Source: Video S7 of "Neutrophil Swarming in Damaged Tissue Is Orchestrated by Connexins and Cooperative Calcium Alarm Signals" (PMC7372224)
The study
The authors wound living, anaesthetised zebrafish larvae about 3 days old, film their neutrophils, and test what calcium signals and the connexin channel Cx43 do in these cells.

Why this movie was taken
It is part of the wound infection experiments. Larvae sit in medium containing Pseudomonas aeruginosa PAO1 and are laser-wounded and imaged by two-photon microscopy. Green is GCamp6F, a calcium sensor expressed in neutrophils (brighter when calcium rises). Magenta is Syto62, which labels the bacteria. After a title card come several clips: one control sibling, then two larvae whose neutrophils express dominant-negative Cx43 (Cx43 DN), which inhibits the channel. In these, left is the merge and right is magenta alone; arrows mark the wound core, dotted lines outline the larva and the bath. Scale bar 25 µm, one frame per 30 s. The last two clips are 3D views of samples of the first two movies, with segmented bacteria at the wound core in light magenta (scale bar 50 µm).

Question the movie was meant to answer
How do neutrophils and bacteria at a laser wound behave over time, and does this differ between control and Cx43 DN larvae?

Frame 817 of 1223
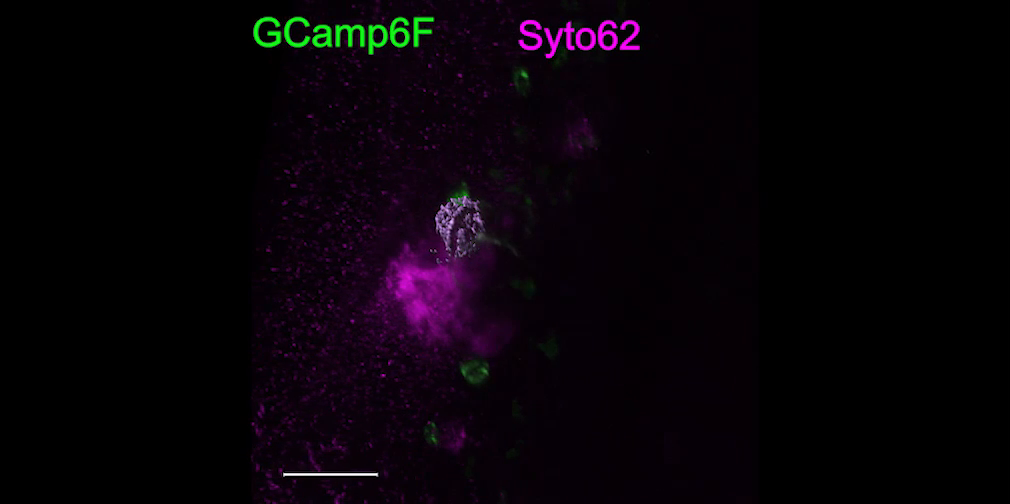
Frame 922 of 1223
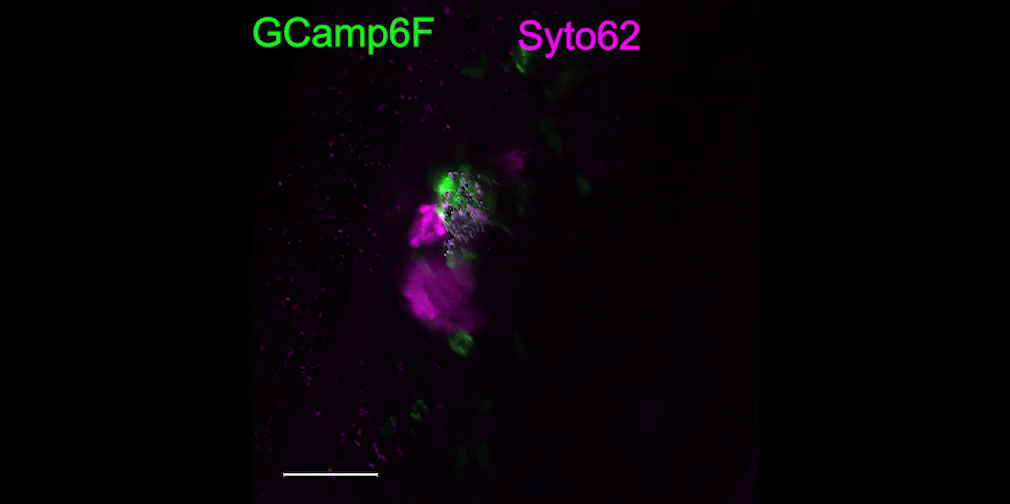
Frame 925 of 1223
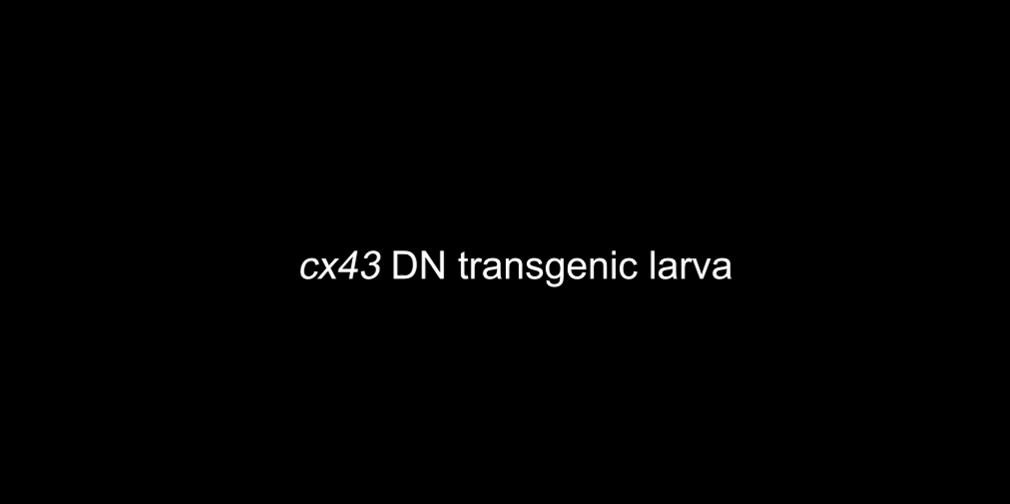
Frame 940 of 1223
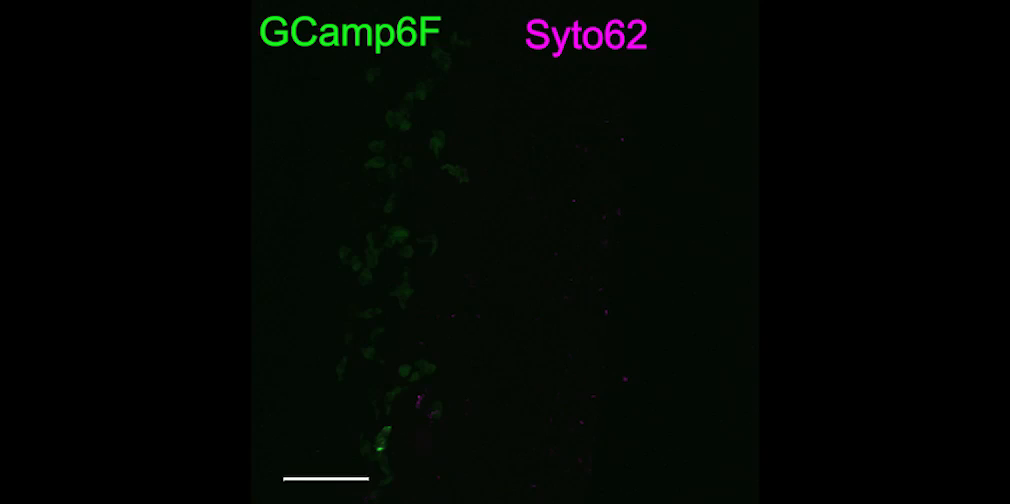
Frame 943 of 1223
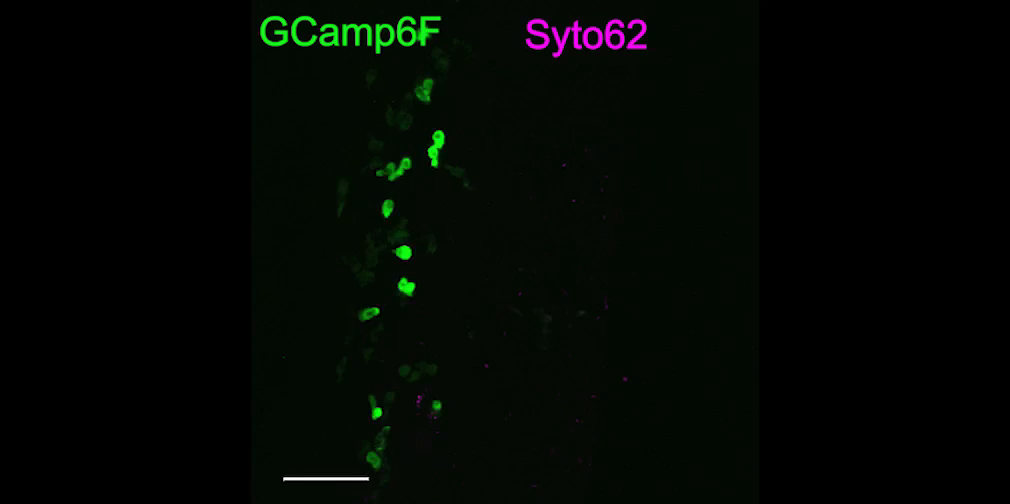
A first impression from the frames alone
Cell-sized Syto62-rich clumps without clear GCaMP6F lie along the flank, and one appears beside the swarm. Lobed Syto62 clumps much larger than single bacteria lie on the flank. One appears nearer the core by frame 922, and another suddenly abuts the calcium-bright neutrophils there. The notes suggested drifting shed cells. They could instead be GCaMP-negative phagocytes, for example macrophages, loaded with bacteria and converging on the swarm. Other options are neutrophils that lost GCaMP6F on dying, or bacterial flocs. If they are carriers, unlabelled cells would move bacteria to or from the swarm and affect clearance counts.

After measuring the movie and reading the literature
Probable bacteria-eating swimmers around an infected fish wound
In one of three filmed fish larvae, large bacteria-bright clumps that come and go around the wound look more like single-celled grazers in the bath (perhaps ciliates, not proven) than fish immune cells, while two smaller clumps that stay on the flank for minutes remain unidentified.

The first reader was right that large Syto62-bright clumps without matching neutrophil signal surround the control larva's wound. Two different things were pooled.

What they are could not be tested: no movie has bright field, a protist marker or a macrophage marker. What follows on identity is inference from shape and timing in one larva.

The striking clumps are oval bodies, many packed with round bright balls. A test for objects present in one kept frame but not its neighbours picks them up in 7 of 38 frames of the timed control clip; 7 of 23 distinct time points of its 3D version show them, one of these by eye. The views show the same larva, so these are not independent. The test found none in two Cx43 DN larvae, though it would miss bodies that stay put. Bodies are roughly 31-52 µm long if the published 50 µm bar is right; the movie labels that bar 25 µm, which would halve them. The 3D bar and the size of round green cells favour 50 µm. Some appear as chains or several copies in one projection, as a body moving during the z-scan would, though several individuals would look alike. At frames 157 and 160 one may have stayed beside the wound. The clearest view is published: Figure 7F, control, 45 min, shows one just below the swarm, filled with round granules and unmentioned in the legend.

Bacteria-eating protists, perhaps ciliates with full food vacuoles, fit best, at about 65%. Tetrahymena takes up fluorescent bacteria within 30 minutes at similar prey density and can live with zebrafish larvae when added. Detached flocs (15%) and macrophages (10%, more plausible if the smaller bar is right) remain.

The second kind is two small flank clumps. The lower, about 15 µm, is present in 10 of 10 kept frames from 121 to 148, brightens, then vanishes. It nears the core, but about half of that is drift shared with a neighbouring cell. The upper is clear in three kept frames. Stained surface cells, macrophages and settled grazers all remain possible, so the carrier idea survives weakly here only.

Consequences for the paper look small, but were not measured. Clearance was taken in a volume limited to the wound core, and free bacteria also decline in a DN bath with no grazer seen. A body touching the core, as at frame 922, could briefly alter the signal. The useful message is a caution: unlabelled grazers may be in bath-infection dishes. A bright-field channel, a bath sample or the raw 30-second stacks would settle it. Ciliate grazing is long known; I found no report of it in such a film.

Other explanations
1. Bacteria-loaded macrophages converging on the swarm. Kind A 10%, kind B 30%. For: lower kind-B clump brightens and nears the core by about 13 µm relative; if the 25 µm bar is right, kind A is only about 15-26 µm long; 157-160 lies beside the wound. Against kind A: bodies over open bath, abrupt arrival, many uniform granules, no continuous track to the core. No macrophage reporter in any movie.
2. Dead neutrophils that lost GCaMP6F. Under 5%. Against: size, granules, no green precursor seen.
3. Drifting bacterial flocs or detached pieces of plug. 15%. For: in DN larva 2 a plug is lost between kept frames 574 and 577, so pieces can detach; passive drift not excluded. Against: plug and flocs there are irregular, not oval bodies of round balls.
4. Sheets or clumps of shed host cells with stained nuclei. 8%. For: granules are near nuclear size. Against: compact, oval, recurring.
5. Display or splice artefact. Under 2%: seen in 2D, 3D and the published still.

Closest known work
Nearest opened: PMC4017142. Tetrahymena fed fluorescent E. coli, imaged with ingested prey after 30 min at 10^7 prey/mL. Same prey density and time scale; no fish or wound. What is left as new is only that such grazers may be present, unremarked, in a zebrafish wound-infection film.
PMC7372224 (opened): source; pictures a body without comment.
PMC3406073 (opened): Tetrahymena kept with zebrafish larvae on purpose as food, and able to feed on a fish pathogen in fish water.
PMC11825101 (opened): wounded zebrafish immersed in P. aeruginosa; bacteria mostly outside macrophages at 1.5 h, inside them later; closest case for the macrophage reading.
PMC13435720, PMC7601845 (search abstracts only): ciliate predation on P. aeruginosa; packaging of bacteria by ciliates; no fish wound.
The searches (titles and abstracts of open papers only) found no report of ciliates in such a film.

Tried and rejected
Convergence on the swarm: not shown for kind A (no track over frames); for the lower kind-B clump about half the apparent approach is shared drift. 'Never stays into the next frame' was dropped because of 157-160. Automated tracks of the upper clump are unreliable: the 3D view rotates and the peak jumps to another object at 880; 2D maxima outside 154-160 are other objects. Grazing as the cause of fewer bath bacteria: not needed, since the DN bath falls too. Genotype difference: 1 control and 2 DN larvae, no inference. Speed: not measurable, only every third video frame decoded.

